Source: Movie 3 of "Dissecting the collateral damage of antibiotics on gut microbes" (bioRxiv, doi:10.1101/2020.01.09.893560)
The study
The authors measure how antibiotics of all major classes act on common human gut bacteria grown without oxygen. For macrolides and tetracyclines, they examine what happens to individual species during treatment, using colony counts, live/dead staining, growth curves and time-lapse microscopy.

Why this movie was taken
It is the no-drug control for a matching film of the same species with the macrolide erythromycin (15 µg/ml). Bacteroides uniformis was precultured anaerobically, diluted, grown for 3 h at 37°C, then spotted on a pad of MGAM medium with 1% agarose, here without antibiotic. The slide was sealed with valap to limit oxygen entry and imaged outside the anaerobic chamber. Single panel, phase contrast, 60X oil objective; no fluorescent marker, and the cells appear dark on a grey background. The printed clock runs from 00:00 to 02:35, read as hours:minutes, about 5 min per frame over 32 frames. Scale bar 5 µm (printed as "5 uM").

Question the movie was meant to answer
How do B. uniformis cells behave over time under these sealed-slide imaging conditions when no antibiotic is present, in number, shape and integrity?

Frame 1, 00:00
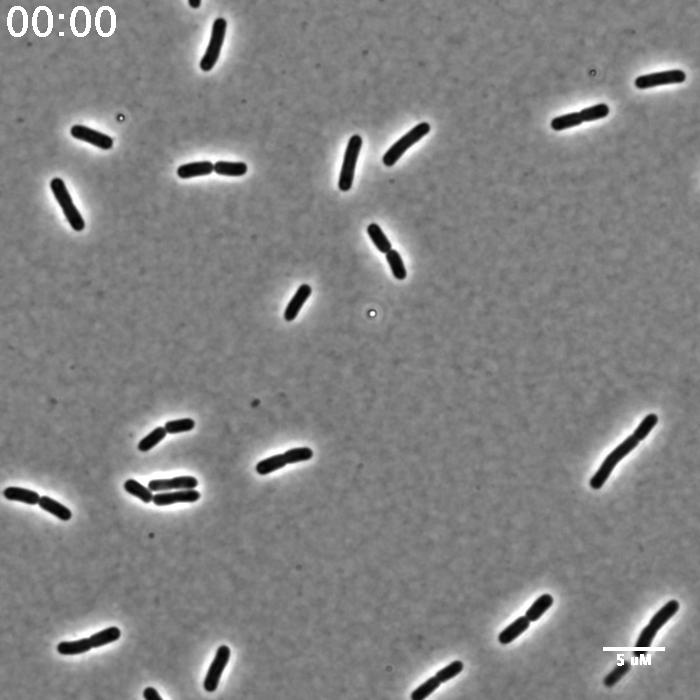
*Bacteroides uniformis* is a rod-shaped, Gram-negative gut anaerobe that lives by fermenting carbohydrates. In rods like this, new peptidoglycan lengthens the cell wall, and an FtsZ-based division machinery then pinches the envelope at midcell to make two daughters. Phase contrast reports mainly dry mass: an intact cell packed with protein and ribosomes looks dark, whereas a lysed one that has leaked its cytoplasm turns pale.

The cells carry no drug, so the film asks what the sealed pad alone does to them, as the baseline for erythromycin, which blocks ribosomes. Oxygen is the main uncertainty: in the relative *B. thetaiotaomicron*, aeration inactivates two key metabolic enzymes and stops growth almost at once, yet the cells stay viable for hours [PMC5210497].

At the start the population looks intact and was evidently dividing in the 3 h preculture. Nearly all cells are uniformly dark with smooth outlines. Many are caught at successive division stages, from single rods of about 3–5 µm through shallowly constricted cells to paired daughters still joined end to end. One longer cell, nearly 8 µm, has an off-centre constriction. One rod in the touching trio looks slightly paler, either because its neighbours' phase halos overlap it or because it has lost some density. A single frame cannot show whether growth continues; elongation or completed septa would.

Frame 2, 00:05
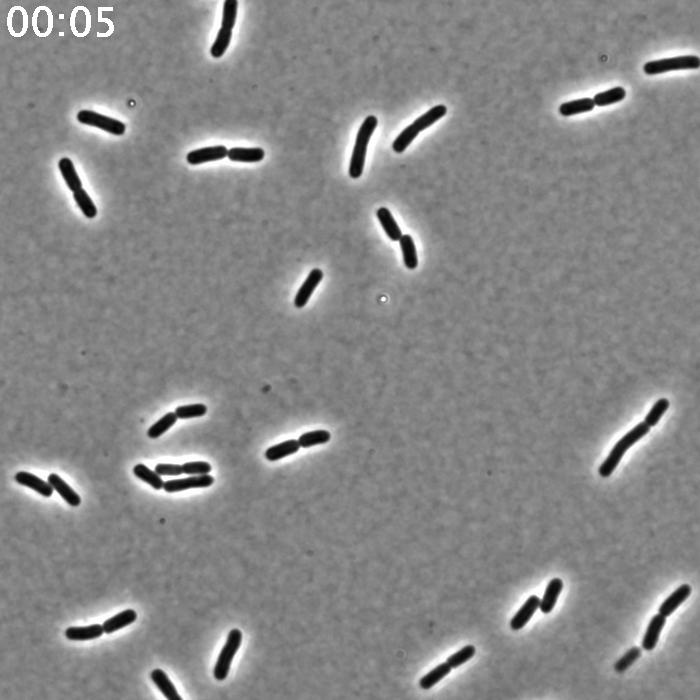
The cells are still growing and dividing, so oxygen exposure during mounting has not visibly stopped wall synthesis or septation. Most rods and pairs have lengthened, many by roughly a tenth in 5 minutes, and constrictions have deepened across the field. One left-hand rod that was nearly smooth now has a clear midcell waist, and shallow waists in several other cells have become narrow junctions. The off-centre constriction in the long cell has also deepened, marking off one short and one much longer compartment.

Two end-to-end pairs have slipped partly side by side, which suggests their septa are finished or nearly so, letting elongation against the pad buckle the weak joint.

In the touching trio, the pale rod is now pinched at midcell, so it is dividing and its paleness is probably its neighbours' halos rather than damage. The terminal cell of the lower-right chain, earlier partly hidden by the scale bar, is also pale. It lies at a chain end with little crowding and keeps its rod shape, so it has probably lost some cytoplasmic density without fully lysing.

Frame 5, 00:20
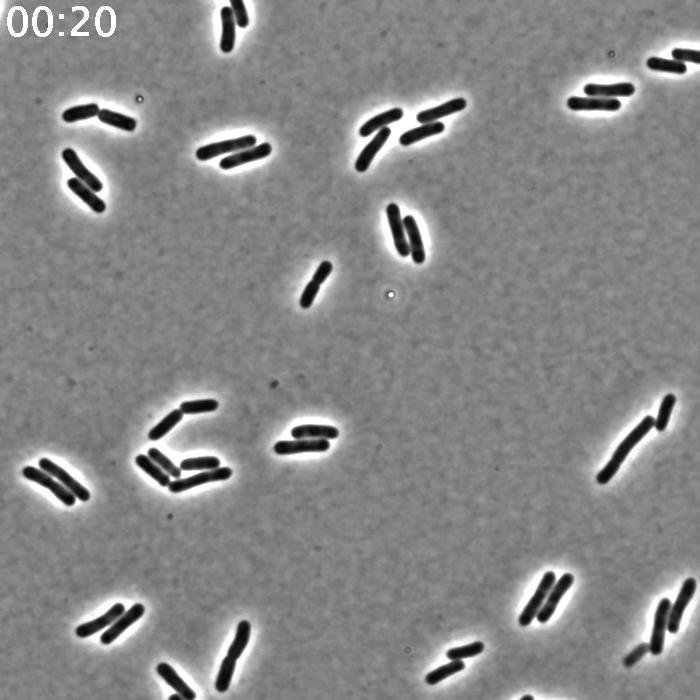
The population is growing fast: many daughters have lengthened by a quarter to a half in 15 minutes, so oxygen has not yet visibly slowed wall synthesis or septation. One upper-central rod had a narrow waist by 00:10, hinged there by 00:15, and its daughters now overlap, so the late steps of division take about 10 minutes. The lone central rod and a lower rod have only now formed clear waists, which fits an unsynchronised culture.

Most sister pairs have slid alongside each other. *Bacteroides* lack flagella, so this is probably growth-driven: elongating sisters push on each other, the weakened junction buckles, and surface adhesion may keep them together.

The long cell has shed its short compartment, while the long remainder keeps elongating without a clear new septum.

The pale rod in the former trio has split and both daughters lengthened, so it was healthy despite looking pale. The lower-right pale cell has not lengthened beside growing neighbours, so it is probably inactive or dead. No cell visibly lyses.

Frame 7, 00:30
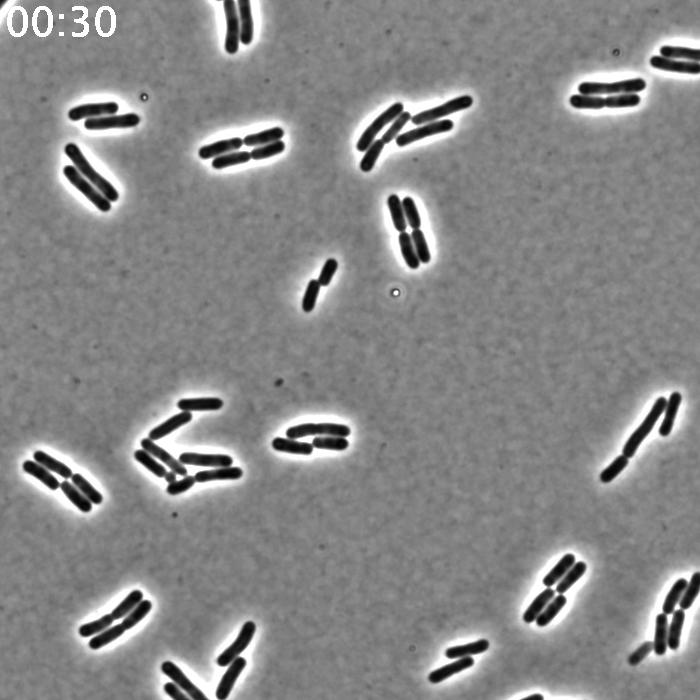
Many sister cells have now completed another division almost together, so two-cell groups have become parallel four-cell blocks. Their rods were still undivided at 00:20, waists or splits appeared in some at 00:25, and by 00:30 clear gaps mark both midcells. Sisters inherit similar size and birth time, which probably keeps them in step for a generation. The match is loose: in two groups one sister has split while the other has only a shallow waist. Since their previous septa were closing at about 00:00–00:10, a cycle of roughly 25–30 minutes seems likely, with no visible oxygen penalty.

The long cell formed an off-centre constriction by 00:25 and has now pinched off another short daughter, leaving a remainder about twice its length. It probably skipped earlier divisions and is now cutting off normal-sized units.

The lower-right pale cell still does not lengthen while its neighbours divide. Another daughter, wedged among upper-central cells, now looks paler; its neighbours' phase halos could explain this without lysis.

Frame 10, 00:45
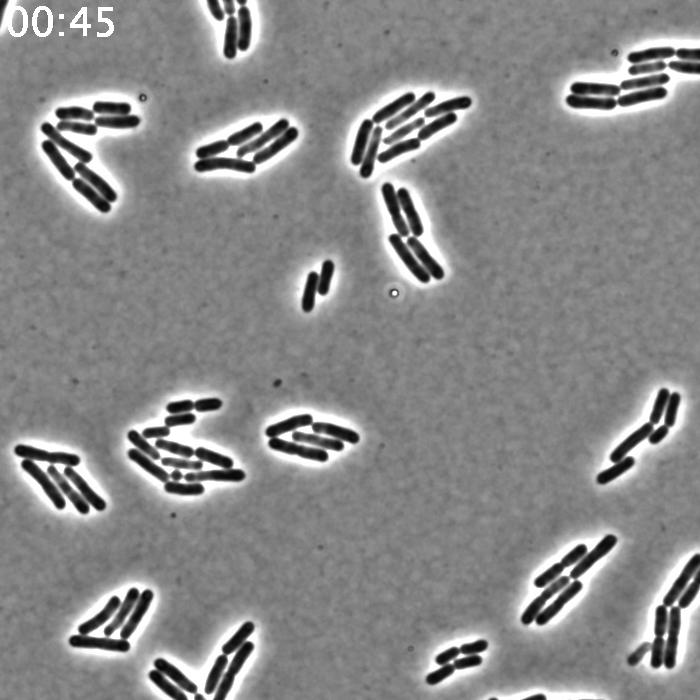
The population remains in rapid growth at 45 minutes, still with no visible oxygen penalty. Daughters born around 00:30 have lengthened by roughly 40–50%, and pairs that lagged, such as those at the upper left, have now divided. Growth rates vary, though: the lone central sisters gained only about 20% while sliding alongside each other. As four-cell blocks elongate, their junctions buckle and sisters slide or swing into splayed stacks.

The long cell's remainder has divided again, restoring near-normal lengths. Division is not always central: in the former trio's colony, a tiny rounded body about 0.9–1 µm long, which was budding from a rod's end, is now separate, and a neighbouring rod narrows near its pole without separating there. A misplaced septum probably cut the tiny body off. It could be a DNA-free minicell or a very short living daughter; only regrowth would tell them apart.

Inner cells look paler wherever rods crowd together, yet several keep elongating or dividing, which supports the halo explanation. The lower-right pale cell still does not lengthen, and no cell visibly lyses.

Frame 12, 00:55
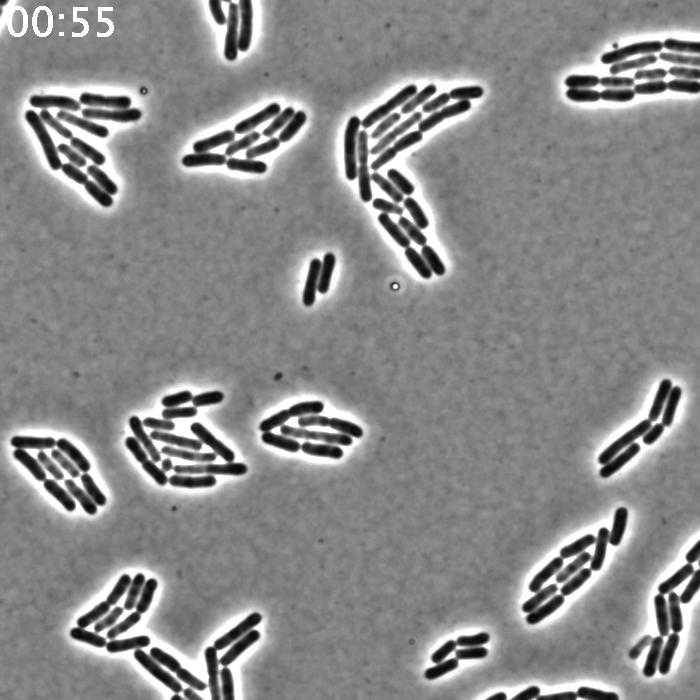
The cells are completing another round of division, which supports the 25–30 minute cycle I estimated. Groups whose last splits were visible around 00:25–00:30 divide again between 00:50 and 00:55: four rods become eight in the left-hand and lower-left colonies and in the block below the upper-central colony. Wall synthesis and septation therefore still keep pace with growth, with no visible oxygen penalty. Crowded inner cells that look pale divide too, so they are viable.

Synchrony is loosening. The lone central sisters lengthen only about 10–15% and slide nearly side by side without dividing, perhaps reflecting slower metabolism. Growth and sliding now bring the upper-central colony into contact with the block below it.

In the former trio's colony, the tiny rounded body has stayed at about 0.9 µm since it separated, which fits either a minicell lacking DNA or a very short daughter growing slowly at first. Its neighbour's polar narrowing has faded without a division there. The lower-right pale cell is displaced but still not lengthening; no cell visibly lyses.

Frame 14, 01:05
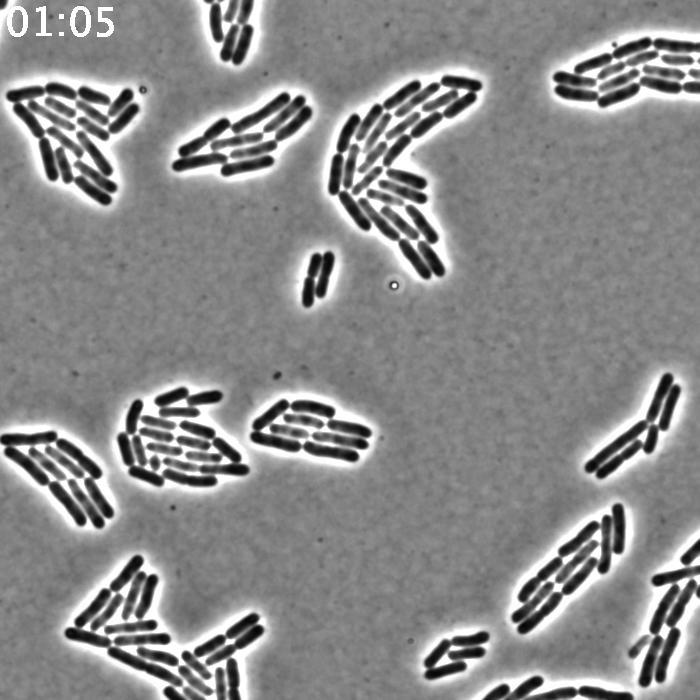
The population alternates elongation with division on the same schedule, so the sealed pad still supports wall synthesis and septation. Cells that had just divided at 00:55 mostly lengthen, by about a quarter or more in the left-hand colony, whereas lagging cells catch up. In the former trio's colony, several long inner rods pinch and separate by 01:05, despite looking pale. The tiny body there turns oval and reaches about 1.1 µm, a first hint that it is growing, which a DNA-free minicell should not do for long.

One lone central sister forms a clear waist by 01:00 and splits by 01:05; the other has only a shallow waist. Their slow elongation therefore lengthened the cycle, to roughly 35–40 minutes, without stopping division.

Growth also rearranges colonies. Where the upper-central colony met the block below, rods in that block swing sideways by 01:00, and a rod from the upper colony moves along its outer flank. Elongating cells probably push against one another and buckle the contact, merging the two into a crescent.

The lower-right pale cell still shows no elongation, and no cell visibly lyses.

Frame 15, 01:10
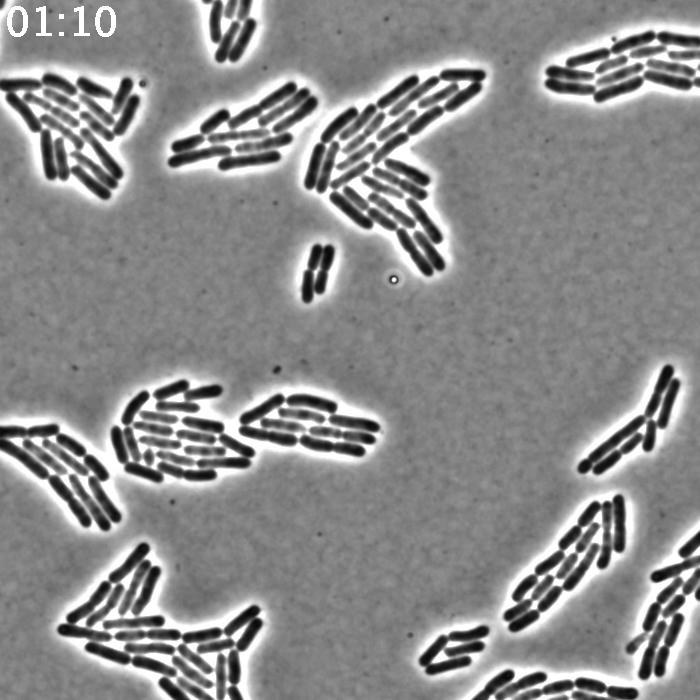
The cells enter another burst of septation, so 70 minutes on the sealed pad still has not visibly stopped division. The slow central sisters are now four cells: the lagging sister's shallow waist became a clear gap within 5 minutes of its partner's, so they are only slightly out of step. In the elongated colony above the pale cell, and in that cell's own cluster, many rods now appear as pairs of short daughters.

Some outer rods of the left-hand colony also split, only 15–20 minutes after the last separations there. My 25–30 minute cycle is therefore an average, with wide variation between cells. Other colonies mainly elongate, with waists forming; at the crescent's bend, growth probably pushes rods outward into alignment.

In the right-hand group, the longest rod is pinched close to its outer pole, possibly another misplaced septum, though separation is not yet visible. The earlier tiny body keeps lengthening slowly, to about 1.2 µm; the pale cell shows no clear elongation, and no cell visibly lyses.

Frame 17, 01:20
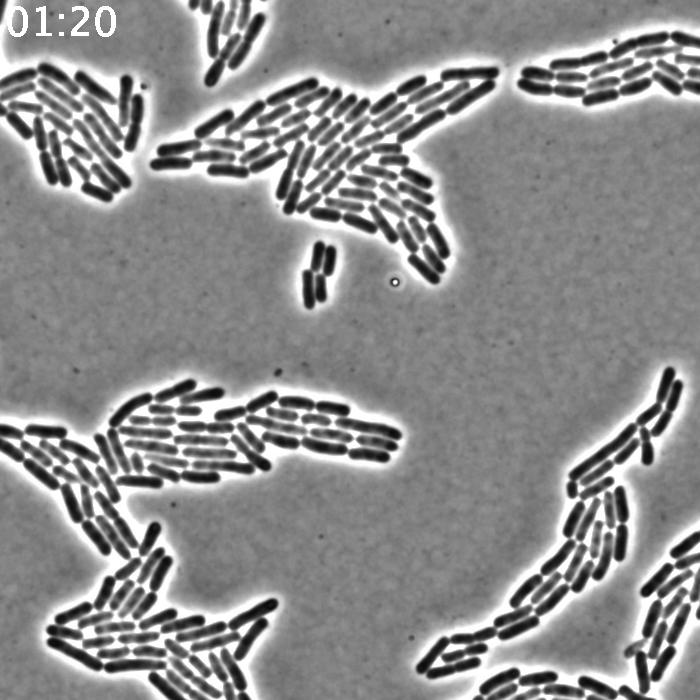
The cells stay in fast growth at 80 minutes, and their expanding colonies are now joining. In the elongated colony beside the crescent, several long rods split by 01:15, just as its leading end touches the crescent. By 01:20 long rods along the contact have divided too, and the gap has closed into a packed sheet. Contact therefore does not visibly halt septation; division and growth-driven pushing probably pack the rods into gaps. Similar bridges link the left-edge colony to its neighbours above and below, and the right-hand groups into a chain.

The right-hand group's longest rod has released the short polar body that was pinching off at 01:10, now about 1.5 µm long. This supports an occasional misplaced septum, though shape alone cannot show whether the body contains DNA. The earlier tiny body gives the better answer: it has become a short rod of about 1.5 µm, over half as long again as when it separated, so it is very probably a living daughter rather than a minicell.

The four slow central cells lengthen only about 10–20%, so they still lag. The pale cell does not elongate and is being displaced by its dividing neighbours; no clear lysis appears.

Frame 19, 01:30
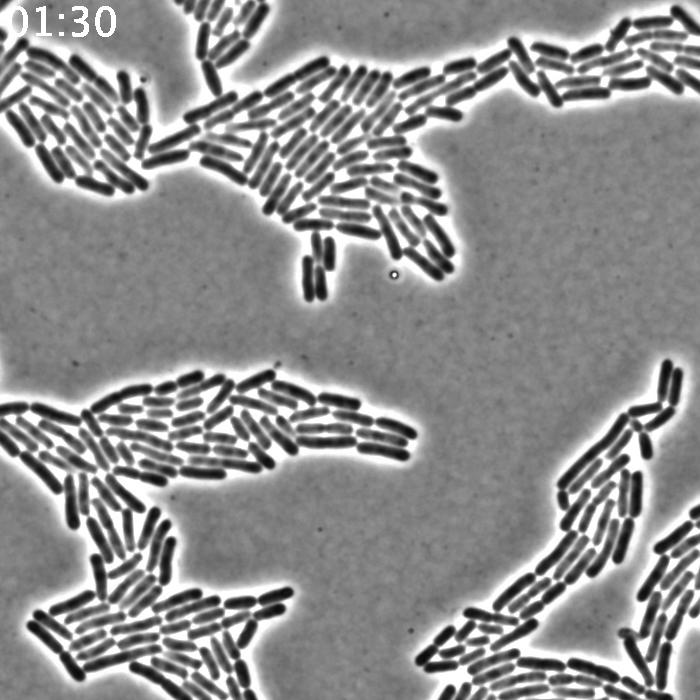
The cells keep growing exponentially at 90 minutes, and their colonies now run out of open space before their division machinery visibly slows. In the crescent, most inner rods lengthen between divisions and pack into side-by-side files. Elsewhere cells divide: by 01:30 the outward-pointing long rods of the lower-left colony and several long rods in the elongated left-hand colony are pairs of daughters.

The crescent touches the upper-right colony by 01:25, and rods at that joint then swing crosswise, as expected if end-on growth pressure buckles the weakest contacts. By 01:30 it also meets the left-edge and top colonies, while the lower end of the right-hand chain joins the colony beneath it, leaving a cell-free patch that is open only at its upper end.

The crescent has also reached the slow central cells. They lengthen only about 10–20% and remain undivided, so their slower growth persists across a generation.

The right-hand polar body has lengthened to about 1.7 µm and the earlier tiny body to nearly 1.9 µm, so both very short cells synthesise wall and are probably viable daughters. The pale cell is pushed aside without elongating; no clear lysis appears.

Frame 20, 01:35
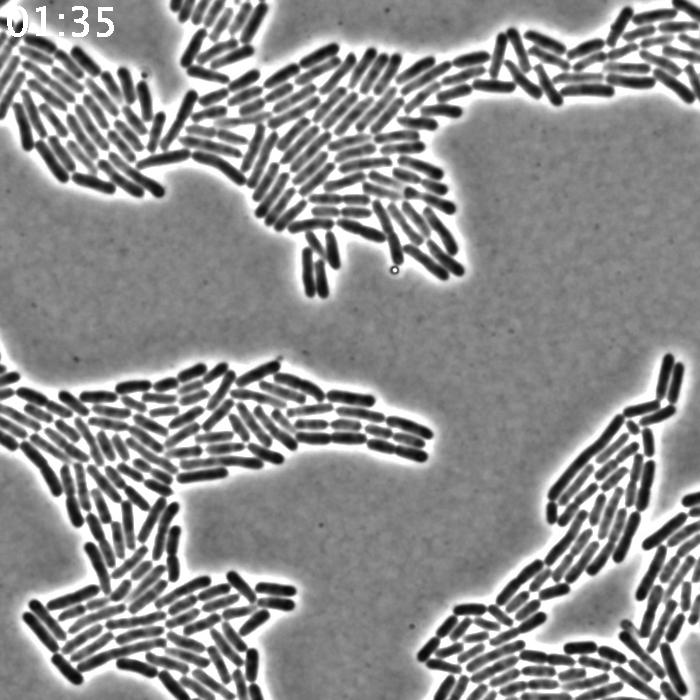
The cells start another round of septation at 95 minutes, so the sealed pad still supports wall synthesis and division. At the free tip of the elongated left-hand colony, several rods that were whole at 01:30 are now end-to-end daughters. The long curved rod on its upper edge and the outer rod in its bridge to the lower-left colony have also split. Division proceeds both at free edges and in packed regions, so crowding does not visibly limit it yet.

Growth pressure again turns into rotation at weak contacts. At the lower-left colony's right tip, rods formerly end to end now lie crosswise or side by side; others swing steeply where the crescent meets its neighbours. The cell-free patch on the right shrinks as its bordering colonies approach each other.

The slow central four tilt but barely lengthen. The right-hand group's longest rod elongates without a clear new split. The once tiny body has reached about 2.1 µm, the length of an ordinary newborn rod, so an extreme off-centre division still produced a cell able to grow. No clear lysis appears.

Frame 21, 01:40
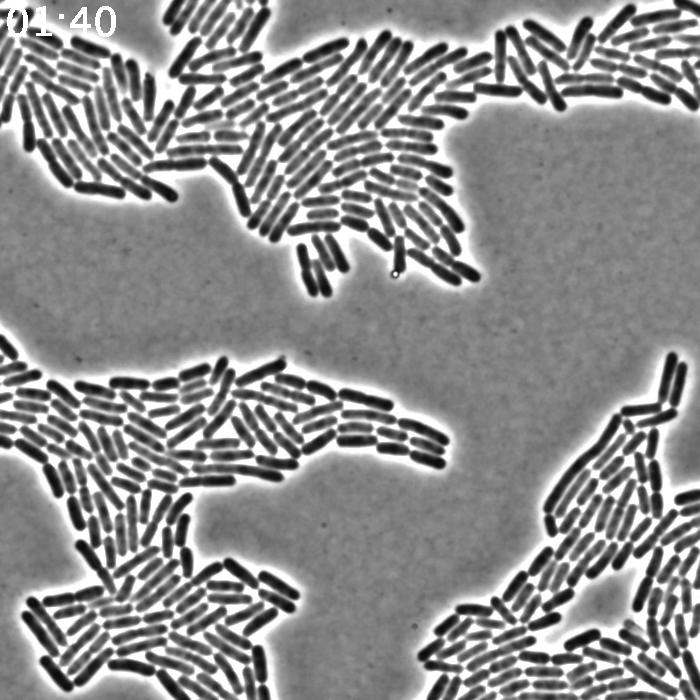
The cells are in the middle of another wave of septation at 100 minutes, so wall synthesis and division still keep pace with growth. Within 5 minutes, many long rods become pairs of daughters: along the left-hand colony's bridge, in the lower-left colony, and at the crescent's edges. On the bridge's outer side and the crescent's lower-left edge, new daughters already meet at an angle. The fresh junction is probably weak, so growth pressure bends it as soon as the septum closes.

One of the slow central four also appears to have split, making five, so those cells lag but still cycle.

At the lower-left colony's tip, two parallel rods swing together, probably pushed by dividing neighbours. The right-hand chain now touches the colony at the field's edge, which encloses the cell-free patch completely.

The longest right-hand rod lengthens and bends without a clear split. No clear lysis appears.

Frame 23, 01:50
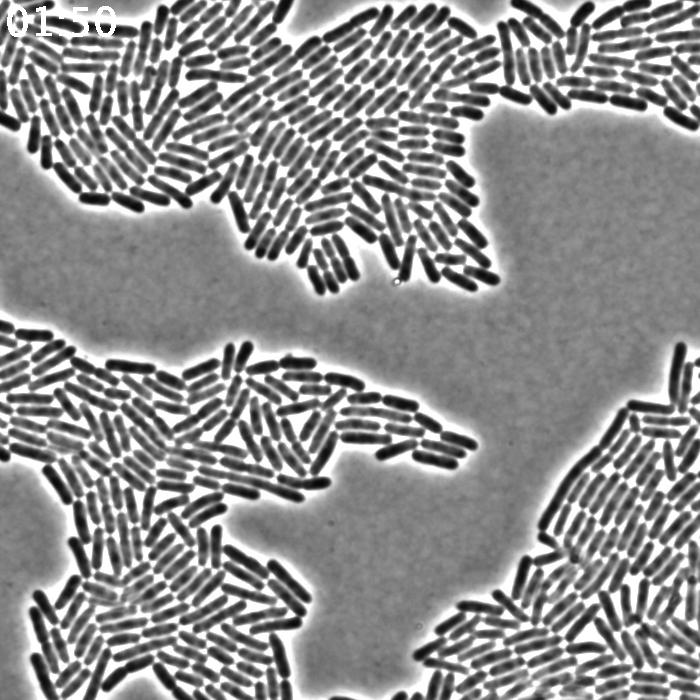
The cells keep dividing at 110 minutes and now pack their remaining gaps with daughters. The right-hand cell-free patch shrinks by 01:45 and is filled by 01:50, while the left-edge and top colonies merge with the crescent into one sheet. Many of the crescent's long rods have become short daughters, still aligned in files, so crowded interior cells continue to septate.

The slow central group has now doubled from four cells to eight short rods as the crescent closes around its base. Its earlier doublings finished at about 00:30 and 01:10, so this lineage keeps a steady cycle near 40 minutes: it is slower than its neighbours but not stalled. The longest right-hand rod finally appears split, off-centre, leaving a long curved remainder of about 8 µm. Its small polar neighbour swings outward and is about 2 µm long, up from roughly 1.35 µm at 01:15, so it is still growing.

A few inner cells, in the left-hand colony and near its bridge, look pale, blurred and apparently overlapping, and a few rods also overlap where the right-hand patch closed. Lateral pressure is probably tilting or lifting them out of the monolayer, though local density loss cannot be excluded. No clear lysis appears.

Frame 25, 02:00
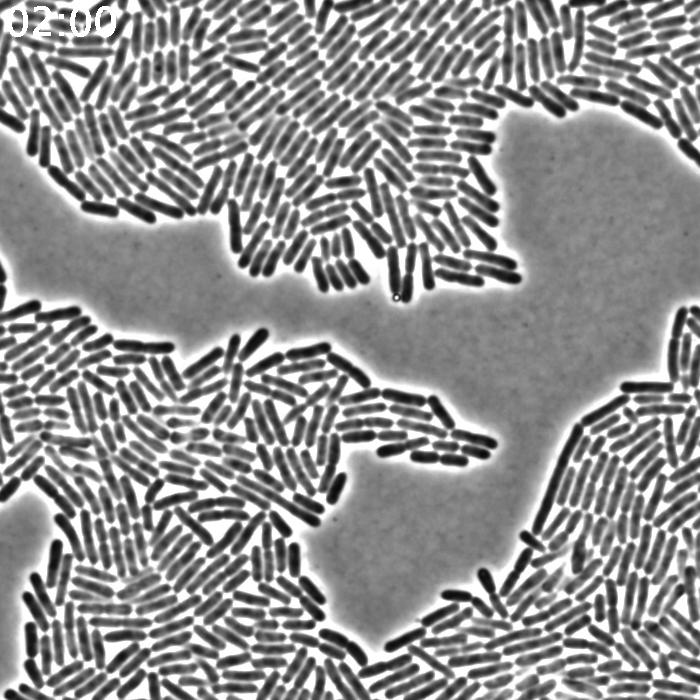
The cells are still growing and dividing at 120 minutes, and the crowded sheet now seems to be pushing some of them upward. In the left-hand colony, the few blurred inner cells of 01:50 become a broader patch where faint rods cross sharper neighbours. Probably, daughters boxed in on all sides relieve lateral pressure by tilting and starting a second layer; similar blur appears in the right-hand sheet. In *E. coli* microcolonies under agarose, cells likewise leave the plane near the colony centre once lateral compression and friction overcome the pad's downward push [PMC4208374]. Overlap explains this better than lysis, since no empty cell outlines are clear.

Free edges still yield sideways. Long outer rods of the lower-left colony split by 01:55, and a rod on the left-hand colony's underside swings from lengthwise to steep. By 02:00 the lower-left and right-hand colonies have joined, and the notch beside the bridge has largely filled.

The longest right-hand remainder lengthens by about 13%, to roughly 9 µm, without a clear split, so its elongation still outruns septation. It now meets its shed daughter at an angle, supporting that separation, while the polar body has grown to about 2.5 µm.

